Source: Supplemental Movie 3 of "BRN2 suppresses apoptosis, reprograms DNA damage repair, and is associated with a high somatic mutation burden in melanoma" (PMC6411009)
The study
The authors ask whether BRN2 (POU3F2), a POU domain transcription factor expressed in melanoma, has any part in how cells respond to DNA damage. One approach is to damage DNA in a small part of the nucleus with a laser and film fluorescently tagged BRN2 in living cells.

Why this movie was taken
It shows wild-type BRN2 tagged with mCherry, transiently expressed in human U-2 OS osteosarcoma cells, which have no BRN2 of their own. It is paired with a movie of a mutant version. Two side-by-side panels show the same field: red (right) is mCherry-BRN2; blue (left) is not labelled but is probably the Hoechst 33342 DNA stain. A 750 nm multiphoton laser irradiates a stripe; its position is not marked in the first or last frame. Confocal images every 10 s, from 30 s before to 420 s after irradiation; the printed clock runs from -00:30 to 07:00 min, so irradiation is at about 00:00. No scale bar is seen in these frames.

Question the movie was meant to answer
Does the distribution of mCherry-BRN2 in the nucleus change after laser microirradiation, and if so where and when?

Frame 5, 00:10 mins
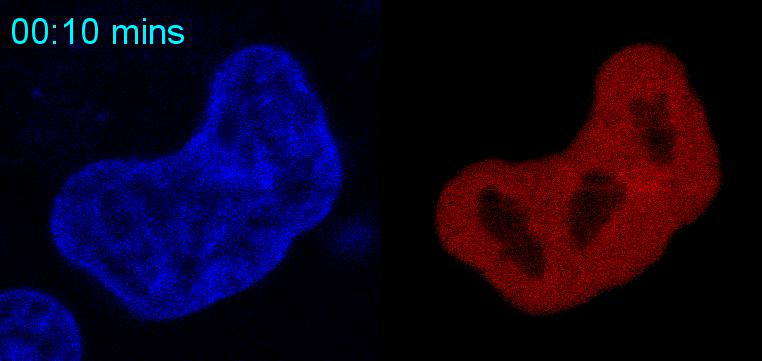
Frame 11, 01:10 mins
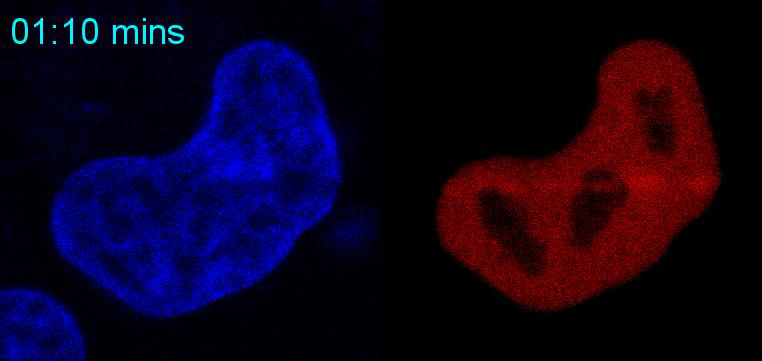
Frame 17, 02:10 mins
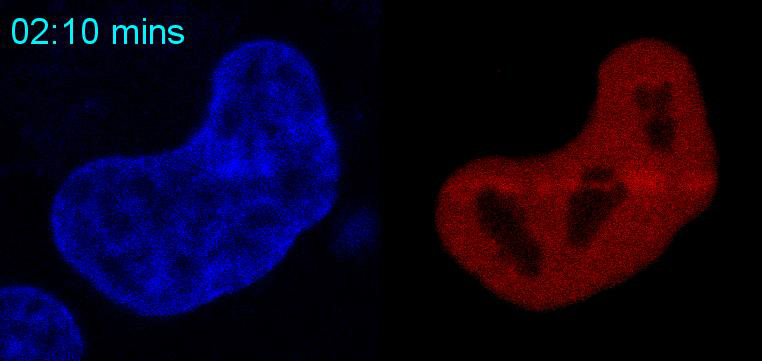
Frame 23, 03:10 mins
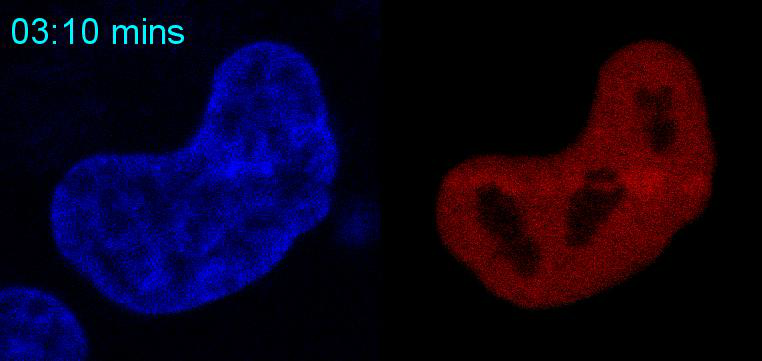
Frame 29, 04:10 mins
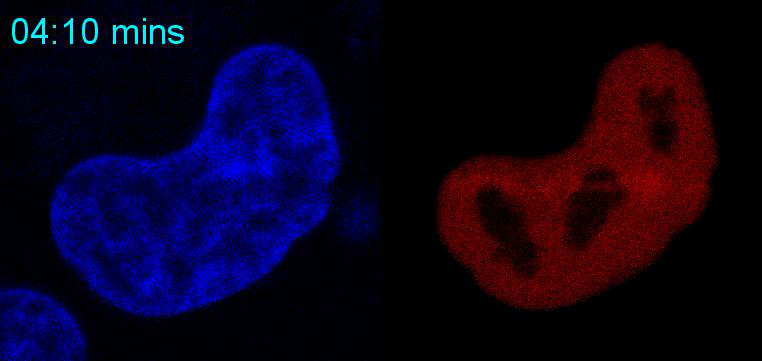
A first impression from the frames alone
BRN2 enters an irradiated nucleolus within 10 s and is later partly re-excluded while the adjacent track holds. Seen: BRN2 is depleted from the central nucleolus through 00:00. A bridge appears across it at 00:10, matches nucleoplasmic brightness by about 01:00, then fades gradually from about 03:20 to about two thirds of nucleoplasm by 05:30. It is barely discernible in the last frame. The flanking nucleoplasmic track stays enriched and the other two nucleoli stay depleted. Known: nucleoli are condensates that hold rDNA and exclude many nucleoplasmic proteins. Inference: the laser may briefly melt or breach the condensate, which then closes, or BRN2 may bind exposed rDNA whose sites vanish sooner. The separate time courses suggest that nucleolar entry and retention on damaged chromatin are different processes. The bridge reaches only nucleoplasmic level, so loss of exclusion without any binding could explain it.

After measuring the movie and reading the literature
Laser line lets BRN2 into the nucleolus
In the one wild-type mCherry cell filmed, BRN2, normally kept out of the nucleolus, appears within 10 seconds where a damaging laser line crosses it and later partly fades; in the one mutant cell filmed, BRN2 that cannot bind DNA also enters, but why is untested.

What cannot be tested here comes first: there is no z-stack, nucleolar marker, inert mCherry control or raw intensity file. The event can be measured; its cause cannot be settled.

A nucleolus normally keeps BRN2 out. In this one wild-type mCherry cell the laser line, located by its loss of Hoechst signal, crosses the top of the central nucleolus, and there BRN2 appears in the first frame after irradiation. Relative to unirradiated nucleoplasm the strip goes from 0.48 to 0.72 at 10 s, about 1.08 at 1-2 min and 0.77 at 7 min, while the rest of that nucleolus and two others do not gain. The observation is real.

Its second half needs trimming. Unirradiated nucleolus also darkens relative to nucleoplasm, so black level exaggerates the raw fade; an offset-proof scale leaves 57% of the peak gain (51-62%). The main right flank keeps 94%, but only 2 of 6 flank regions hold that well, and the far right end keeps 66%. The paper's mean stripe also declines after 150 s. Focus change could contribute to the fade.

The mutant movie asks whether DNA binding is needed. N406A's track crosses a nucleolus and that strip brightens at once, 0.578 to 0.648 (SD 0.002), with another nucleolus unchanged; 4 of 6 boxes exceed the maximum of 191 off-track dark boxes. So in 1 of 1 mutant cell entry occurs without sequence-specific binding. In S1, a large nucleolus clipped by the line also fills (2 of 4 boxes above the null). With PARP inhibitor the result is split: one cell gains above all null boxes, the other does not.

I favour local loss of exclusion plus recruitment, at 0.5. Plain recruitment to nucleolar chromatin stands at 0.35, because N406A retains weak recruitment, because a dimmer gap lies between bridge and left flank, and because N406A's larger absolute gain vanishes if the display gamma is near 2, although its larger fold gain remains. A barrier that recloses is not supported: the mutant strip keeps rising to 7 min, though its late values are weakened by nearby changes. Release of recruited wild-type BRN2 is inference.

The paper shows this cell in Fig. 3D, bridge visible at 120 s, but plots whole-stripe means in Figs 3 and S3 and never discusses nucleoli. UBF1 gain in irradiated nucleoli is known; what is left as new is an excluded factor and its DNA-binding mutant entering. The practical caution: stripe averages that include nucleoli may mix entry with recruitment.

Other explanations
1. Ordinary damage recruitment to rDNA or nucleolar chromatin, no loss of exclusion: 0.35. For: bridge timing like the flank, peak near the paper's 150 s; a dimmer gap (0.77) separates the bridge from the left flank (1.5), unlike an open channel; equal absolute N406A gains if display gamma is about 2. Against: N406A does not bind DNA in the paper's EMSA yet gains a larger fold in nucleolus than nucleoplasm; one PARP-inhibited dark body gains.
2. Pure loss of exclusion, no binding: 0.08. For: level close to nucleoplasm. Against: slow rise to about 100 s; small overshoot on the contrast scale (1.12).
3. Drift or focus for the APPEARANCE: 0.02 (onset at the laser frame, position on the Hoechst-loss line, neighbours unchanged). For the later FADE, focus or reshaping: about 0.3, untestable without z; bulk nucleolar contrast also drifts.
4. Photoconverted Hoechst or laser-made autofluorescence: 0.05. Against: wild type keeps rising for about 100 s and nucleoli are Hoechst-poor. No unlabelled irradiated cell to test it.

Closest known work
Nearest: PMC4293114 (opened by passages): GFP-UBF1 accumulates within seconds in UVA-irradiated nucleoplasm and, measured separately, irradiated nucleoli. Same: live local gain inside irradiated nucleoli. Differs: UBF1 is a resident nucleolar protein, no DNA-binding mutant, and 53BP1/gammaH2AX are described around UBF1-positive nucleolar regions. Left as new: a normally excluded transcription factor, also its DNA-binding-dead mutant, entering a nucleolar strip.
PMC6803363 (opened by passages): ion hits on nucleoli; reviews laser work on nucleoli; local transcription loss, often reduced Parp1 signal in hit nucleolar regions. No entry of an excluded factor in the passages read.
PMC6624289 (opened for laser terms only): WRN/XRCC1 nucleolar shuttling after toxicants, whole cell.
PMC4756852 and PMC6284507 (opened, no nucleol* match): laser recruitment.
PMC5337984 (not opened): CTCF, another DNA-binding factor, recruited via PAR.

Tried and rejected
Whole-nucleus registration was too loose, replaced by local registration. A pooled 'darkest 12% of the track' test was too blunt: control bands in S1 moved late and S3 mixed nuclear edge with nucleolus. Claim that N406A's absolute nucleolar gain is about twice nucleoplasm: dropped, depends on display gamma. Claim of PARP independence: narrowed to 1 of 2 cells. Claim that all flanking track holds: dropped. S1 small dark patches could not be called nucleoli; only the large Hoechst-dark one was used.

